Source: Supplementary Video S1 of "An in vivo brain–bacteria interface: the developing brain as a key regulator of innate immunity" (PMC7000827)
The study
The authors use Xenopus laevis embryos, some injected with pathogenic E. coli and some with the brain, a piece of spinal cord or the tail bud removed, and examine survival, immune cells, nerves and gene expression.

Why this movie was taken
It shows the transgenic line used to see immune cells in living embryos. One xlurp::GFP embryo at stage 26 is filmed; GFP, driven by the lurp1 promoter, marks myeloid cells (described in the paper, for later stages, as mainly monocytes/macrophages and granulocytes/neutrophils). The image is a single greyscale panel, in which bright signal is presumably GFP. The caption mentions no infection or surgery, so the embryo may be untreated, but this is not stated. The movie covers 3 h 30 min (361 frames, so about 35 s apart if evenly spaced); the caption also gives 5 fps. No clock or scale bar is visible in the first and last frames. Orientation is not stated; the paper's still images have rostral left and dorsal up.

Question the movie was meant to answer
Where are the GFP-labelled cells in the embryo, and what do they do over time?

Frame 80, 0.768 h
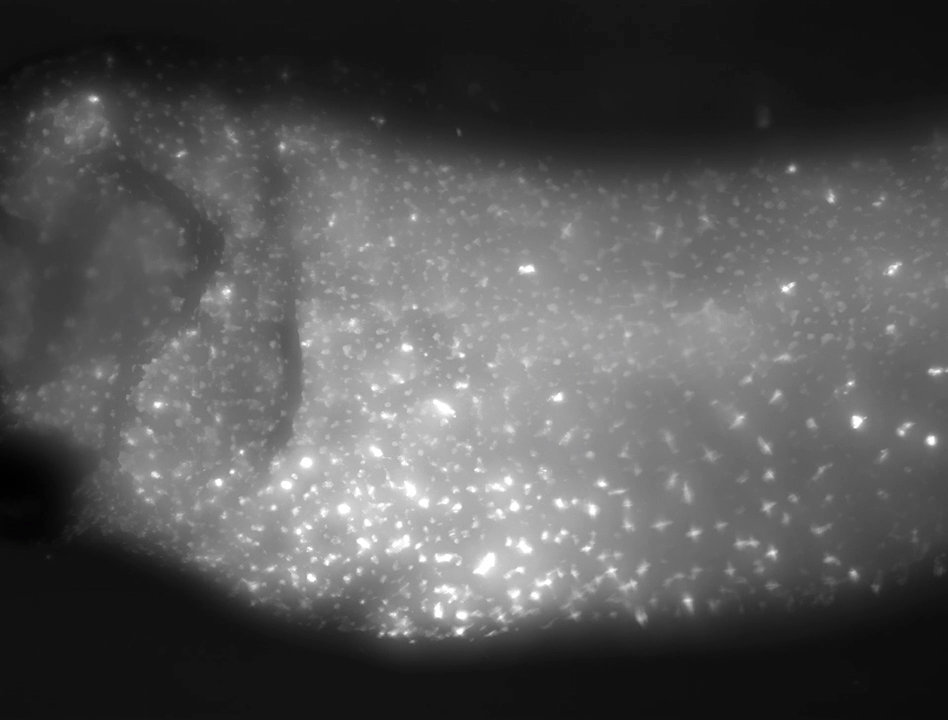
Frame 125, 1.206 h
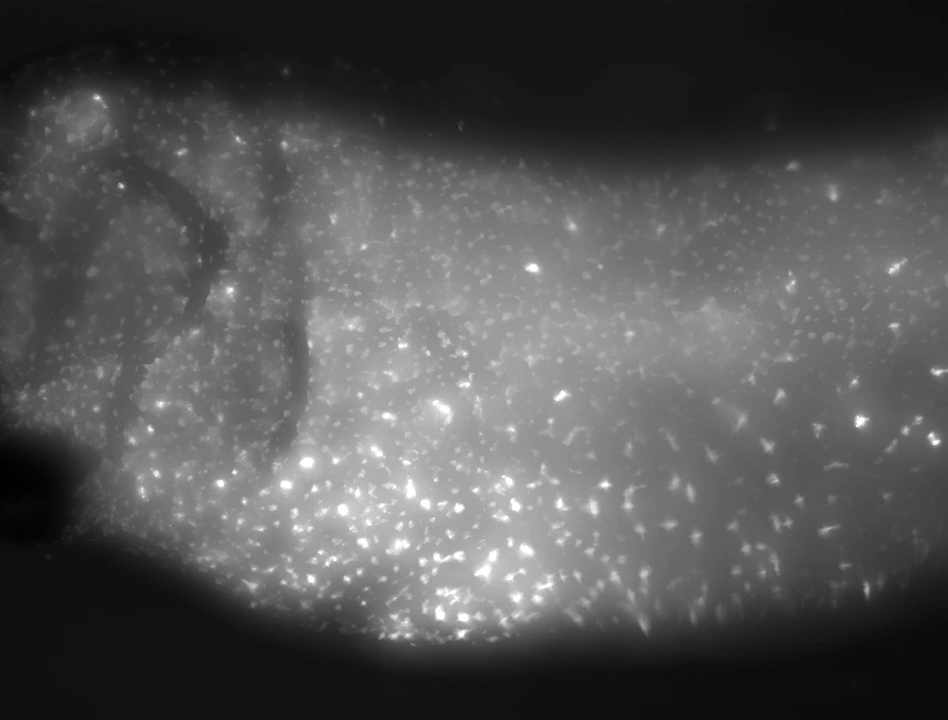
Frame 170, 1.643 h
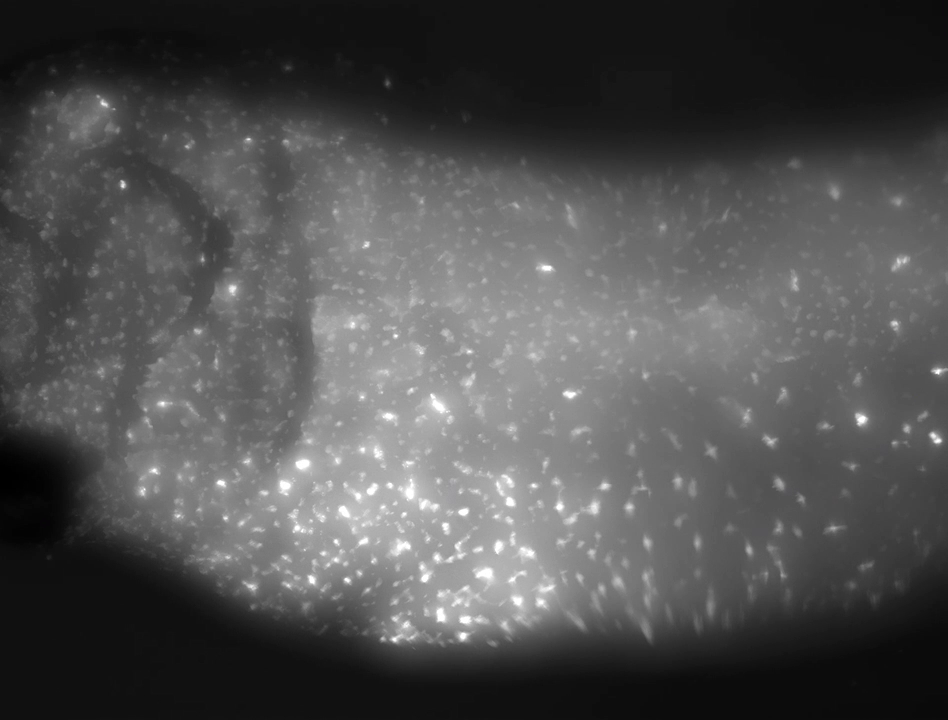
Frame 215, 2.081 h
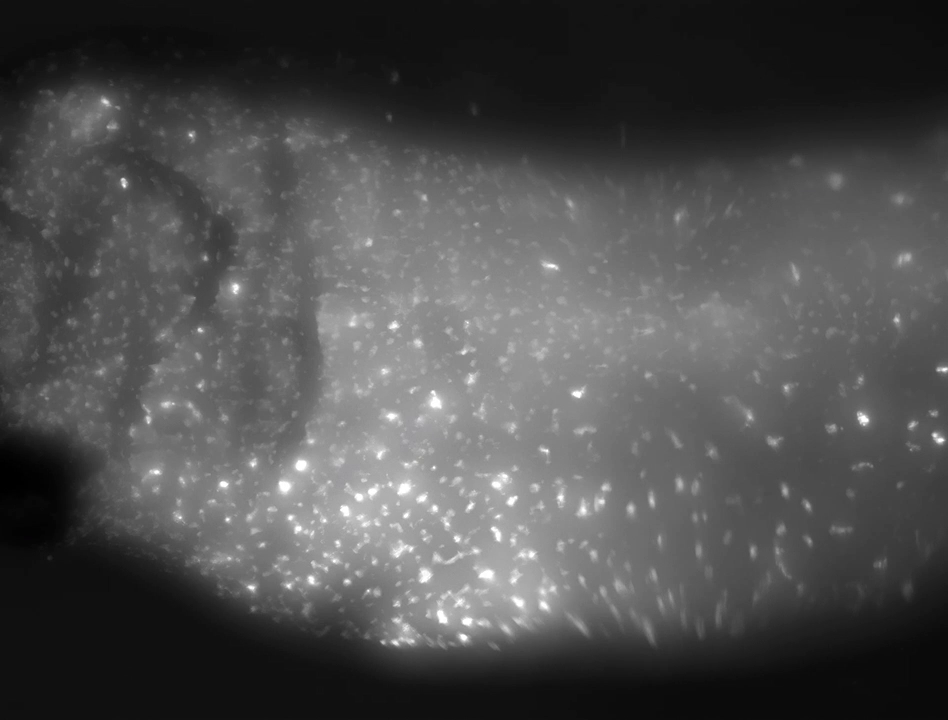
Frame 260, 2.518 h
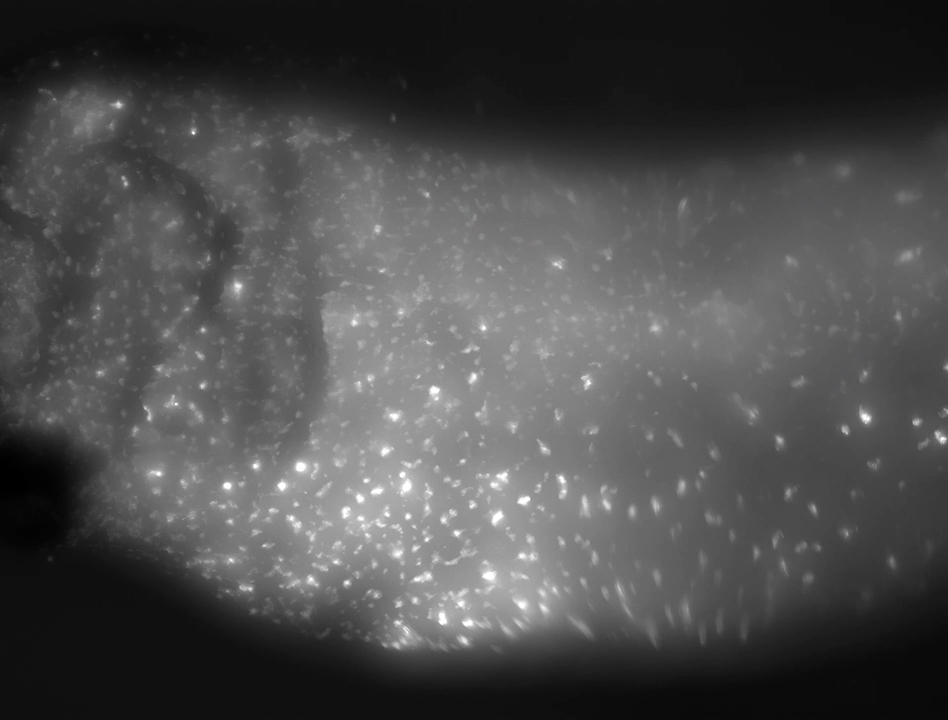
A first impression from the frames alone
One belly body splits into unequal parts; only the smaller part leaves, moving dorsally. Seen: the largest GFP body narrows from about 0.9 h and parts by about 1.3 h. The smaller dorsal body then travels at least two body lengths dorsally by about 2.5 h, while the larger one only drifts with the tissue. Established: contact inhibition of locomotion has been proposed to help these cells leave their source. Inference: this could be an unequal division with one motile daughter, two cells repelling after contact, or overlapping cells drifting apart. The asymmetry is the unusual part: repulsion would normally drive both partners away, and division usually gives similar daughters.

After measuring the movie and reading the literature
Bright clump separates; only one part moves away
In one live frog embryo, a very bright patch of immune-cell signal on the belly pulls apart into a larger piece that stays put and a smaller piece that creeps toward the back; touching cells parting is the likeliest cause, but cell division could not be ruled out.

First, the limits. This is one event in one embryo, with no second movie. The test that would decide between division and separating cells, counting nuclei before the waist forms, cannot be run: nuclei are unlabelled and the body is saturated. Its two parts were never seen apart beforehand.

What is seen. The brightest body in the anterior belly crowd comes apart, and only the smaller, dorsal part leaves. By frames 60-75 it is an elongated, pointed patch about 26 px long. It stretches to 35 px while its waist thins from 13 px at frame 90 to 1 px at frame 130. The pieces cover about 119 and 213 px. By frame 235 the smaller has moved 29.7 px relative to its surroundings, about two of its lengths, while the larger has kept within about 2 px. It was the furthest mover among the bodies that could be followed, but that was only about half of 50 nearby. Drift and focus do not explain this.

What it may mean. I favour two or more touching cells of which one migrated, at about 60%. The patch was among the largest 1% of bodies and six times the median area, and the separation led straight into migration. Departure by one cell while its neighbours stay needs no special mechanism: median relative displacement nearby was 3.6 px, with four other tracked bodies exceeding 10 px.

What counts against it. The body was rounder in frames 1-30, well before the waist, so rounding for division is not wholly absent. Persistent splits outnumber merges, 17 to 9. A later episode is suggestive but not decisive: the mover joins a spot that had been separate for about 90 frames, appears as one object, then moves on, leaving a small body at almost the same place. A bridge at frame 246 and a rounded phase at frames 282-296 mean that the spot could be the mover's own protrusion, or that something other than passing contact happened. Division therefore keeps about 20%, of which about 12% is the unequal, one-motile-daughter form. Repulsion, about 12%, is not favoured, since only one partner moved.

Asymmetry in general is untested. Only 3 of 17 splits allowed both partners to be followed for 60 frames; 2 of the 3 were one-sided.

In print. All six main figures and Supplementary Figs S2 and S3 were viewed, and none shows this event. Single myeloid cells leaving a less motile ventral cluster are already described in Xenopus in PMC13661273. What remains is one ambiguous example of a known behaviour.

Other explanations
(1) Cell division, about 20% in all: unequal with one motile daughter about 12%, ordinary with later differing motility about 8%. For: waist, roughly conserved signal, rounder shape in f1-30, splits outnumber merges 17 to 9. Against: by f60-75 it was pointed and elongated, i.e. not round just before the waist formed; parent very large; daughters polarised. No nuclear marker, so untested. (2) Contact repulsion, about 12%. For: proposed by others to help these cells leave their source. Against: together for at least 75 frames, only one partner moved, and after the later joining the mover went on in the same general direction, a point that assumes the spot is a separate cell. One-sided repulsion not excluded. (3) A cell shedding or tearing off a fragment, about 5%: not tested. (4) Artefact of bleaching, focus or drift, about 3%: against it, the parts separate by over 40 px while the local median drift is about 5 px, and sharpness is equal.

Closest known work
Nearest: PMC13661273 (opened by passages): Xenopus embryonic myeloid cells leave a less motile ventral cluster as single cells, perhaps by contact inhibition, with ectodermal flow as guide. Same: cell type, source, one cell leaving while the source stays. Left as new: only one in-embryo example of a bright body parting into a mover and a stayer, with cause unknown. PMC4398973 (opened by passages): Drosophila hemocytes repel on collision and migrate away; different species, and reciprocal. PMC3157588 (opened by passages): same lurp1:egfp reporter, visible by stage 22 as migration begins; no splitting in passages read. PMC13607135 (opened by passages): exit of primitive myeloid cells from the blood islands and live wound tracking; no splitting in passages read.

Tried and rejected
Earlier separation or arrival of the mover in f1-75: none resolved, limited by saturation. Depth difference by sharpness: none. Drift: subtracted, effect remains. Rounding test: not round just before the waist but rounder at f1-30, so my earlier statement of no rounding is narrowed. Second contact as a clean control: withdrawn to weak support after a closer view; the spot was clearly separate for about 52 min, not over an hour as I first wrote. Survey of 17 splits and 9 merges: 6 of the 17 viewed, several of them flickering thresholds or lobed bodies, so no rate or general asymmetry is claimed. A neighbour at (450,570) stretched into a dumbbell with a long thin bridge: unexplained. No speeds in micrometres: no scale bar.

